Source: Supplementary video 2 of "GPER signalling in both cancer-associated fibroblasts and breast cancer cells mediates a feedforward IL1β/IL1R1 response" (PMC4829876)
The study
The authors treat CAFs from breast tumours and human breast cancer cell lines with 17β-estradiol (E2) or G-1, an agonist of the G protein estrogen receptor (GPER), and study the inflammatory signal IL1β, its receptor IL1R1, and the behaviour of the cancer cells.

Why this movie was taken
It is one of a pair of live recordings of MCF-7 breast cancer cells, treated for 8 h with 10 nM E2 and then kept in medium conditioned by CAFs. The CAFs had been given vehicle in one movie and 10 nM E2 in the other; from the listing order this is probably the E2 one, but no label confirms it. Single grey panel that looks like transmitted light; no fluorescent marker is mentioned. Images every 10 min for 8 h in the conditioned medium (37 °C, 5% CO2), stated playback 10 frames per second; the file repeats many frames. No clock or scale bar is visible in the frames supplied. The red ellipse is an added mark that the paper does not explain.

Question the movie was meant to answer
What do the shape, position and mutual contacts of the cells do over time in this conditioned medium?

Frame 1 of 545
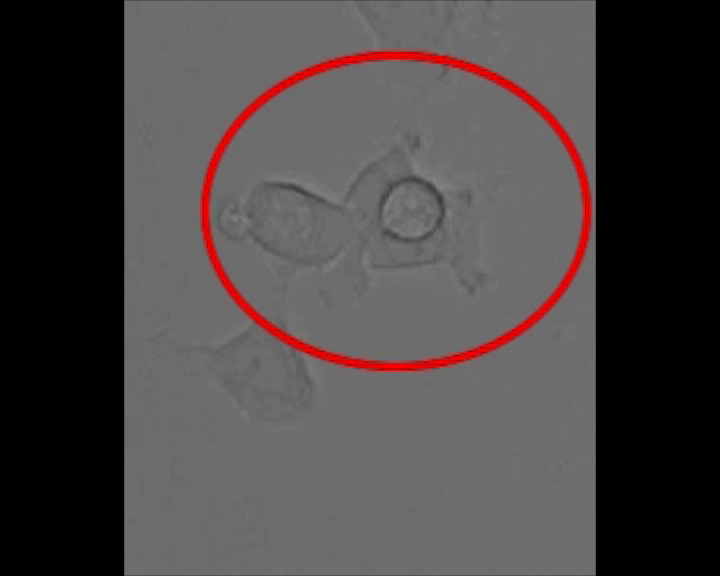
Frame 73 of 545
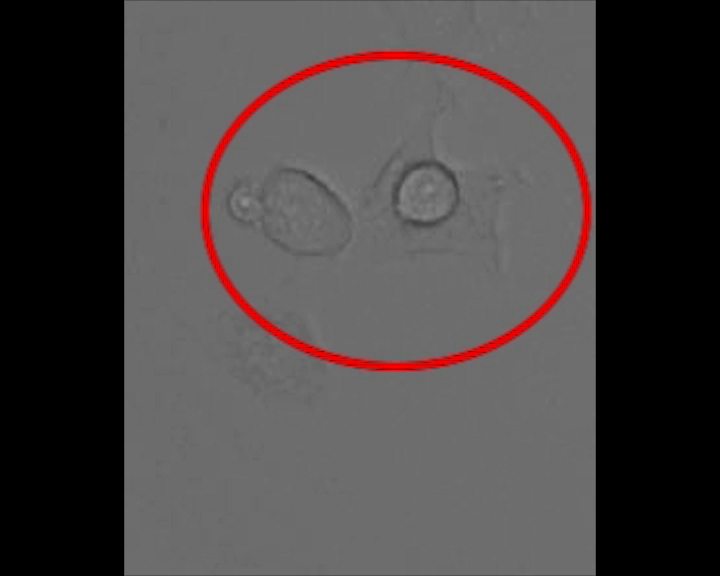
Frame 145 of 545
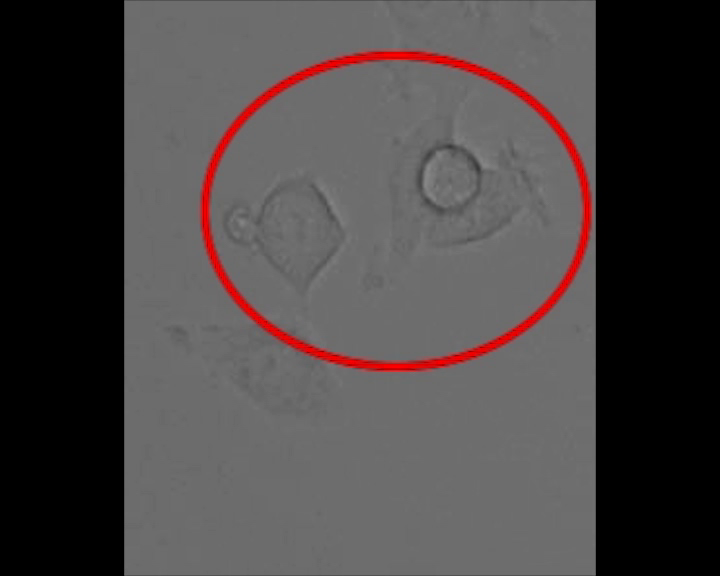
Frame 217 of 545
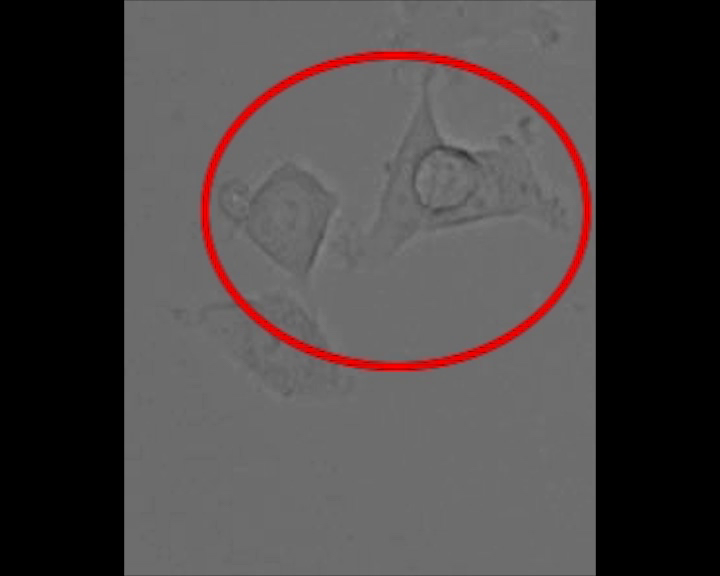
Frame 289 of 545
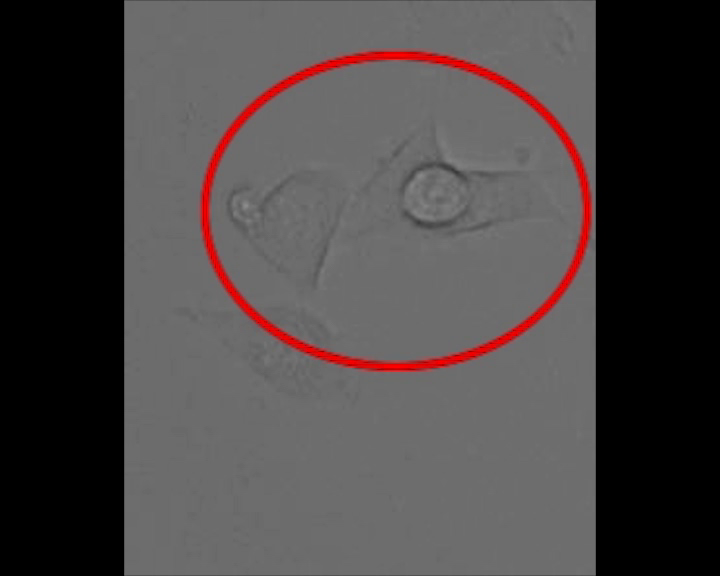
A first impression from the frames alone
A long-lived round body carried by the most active cell, never dividing or leaving: possible cell-in-cell structure, arrested round cell or large vacuole. Frames: the sphere stays round or nearly round and undivided, travels with the flat cell and keeps a sharp rim in most recordings. The flat cell's margin runs past or beneath it. The free round cell in frame 275 is somewhat larger than the sphere. Knowledge: MCF-7 cells are known to form cell-in-cell (entotic) structures, and ordinary mitotic rounding normally ends well before this. Inference: an internalised living cell, a rounded cell lying on the host, a mitotically arrested cell or a large vacuole all remain possible. The background mentions none of them.

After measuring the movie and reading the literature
Lasting round body in one crawling cancer cell
One crawling breast cancer cell keeps a sharp-edged, undivided round body for the whole movie; it is about as likely to be the cell's own thick nuclear region as a swallowed or attached neighbour, and these unstained pictures cannot decide.

The tests that would identify this body, a DNA and a membrane stain in a z-stack, are not available, and two substitute pixel tests did not decide. I therefore claim its persistence, not its identity.

One cell carries a round body in all 90 distinct stills of the file. The body is about 62 px across and its dark rim is closed over a median 94% of the circumference. It is not seen to divide or leave. It is not always round: as the host becomes spindle-shaped, it stretches to an axis ratio of about 1.35 (still 351), then returns to 1.02 (still 447). The length of the record is uncertain, since 90 stills at 10 min would be about 15 h rather than 8 h.

Two readings are nearly level. The body may be the cell's own thick nuclear region rising from a thin lamella (about 45%). It stretches with its host, often shows one nucleolus-like spot, and is close in size to a neighbour's nucleus. By eye no second nucleus is visible. But a template search scored 0.63 around the body and 0.65 at the neighbour's real nucleus, so that absence is not demonstrated. The rim also counts against this reading: at -26 grey levels it equals a free round cell in the same still, while the neighbour's nuclear outline gives -4 to -6.

Alternatively it is a second cell, inside or attached (about 42%). Rim and texture match a free cell, and adherent MCF-7 cells form entotic structures at 1.5-2%, with round inner cells in flat hosts (PMC5624876). Nothing shows entry, degradation, a vacuole space or a crescent nucleus. I first judged that the body never overhangs its host, but a ring measurement does not support so firm a statement: four of 90 stills have background-like arcs of 70-110 degrees outside the rim. A vacuole is disfavoured by the textured interior, and mitotic arrest by continued spreading and ruffling.

None of the four cells in the paired movie has such a body. With one affected cell in total, no effect of oestrogen or fibroblast medium can be inferred. The passages and figures examined (Figures 5-9, supplement) do not mention or show it.

A nuclear dome would be ordinary; entosis is already documented in this line with better proof. Nothing new is established. One z-stack would settle it: a nucleus inside the body and none outside means dome; two nuclei separated by membranes mean a second cell.

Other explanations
Cell-in-cell (entotic), or a round cell attached to the host, about 42%. For: rim and interior contrast equal to a free cell's; smaller than the free cell; adherent MCF-7 form entotic structures at 1.5-2%, with a round inner cell in a host that is flat with lamellae early on (PMC5624876). A cell lying on top is not excluded, since the overhang test was indecisive and 4 of 90 stills have a background-like arc of 70-110 degrees. Against: no visible crescent nucleus or clear space (weak, see above); no entry, exit or degradation seen; it stretches with the host.
Large vacuole or giant vesicle, about 7%. For: E2 raises giant vesicles of 3-42 um in MCF-7 (PMC4102791). Against: textured interior (SD 5.7 against 2.5-3.9) and central spot.
Mitotic arrest, about 4%. Against: the cell stays spread, ruffling and protrusive throughout; no division.
Debris or optical artefact, about 2%. Against: it keeps its size, stretches reversibly and stays with the cell in every still.

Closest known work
Nearest: PMC5624876 (passages opened), entosis in adherent A431 and MCF7. Same: cell line, round inner body in a flat host with lamellae, lasting hours (stages about 1, 7, 3, 3 and >24 h). Differs: identity proved by EM/confocal, crescent host nucleus, large vacuole, no E2 or CAF medium.
PMC4102791 (passages opened): E2-regulated giant vesicles in MCF-7. Same: cell line, E2, large round bodies. Differs: DNA-free vesicles shown with dyes.
PMC3357940 (passages opened): IL-1beta makes MCF-7 fibroblast-like; bears on host shape only.
PMC6002405 and PMC12524069: MCF7 cell-in-cell under other perturbations; listed, not opened.
Left as new: nothing established. An unstained single case in E2/CAF medium adds only context; no paper on that context turned up in a limited title/abstract search.

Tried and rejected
Template search for a second nucleus: 0.63 in the host annulus, 0.65 at the neighbour's real nucleus, 0.45 in empty background; no discrimination, so neither presence nor absence is supported.
Overhang test: a median 33% of the ring just outside the rim looks like background, against 64% for the free cell; thin lamella can itself look like background, so the test does not decide. My first impression that the body never overhangs the host is withdrawn.
Host-shape correlation: host mask merged with the neighbour, areas roughly 7,000-33,000 px; null result not interpretable.
Jitter correction: two trackers of the small left body drifted off target, so no corrected displacement is reported.
Averaging the lower-left cell did not show its nucleus.

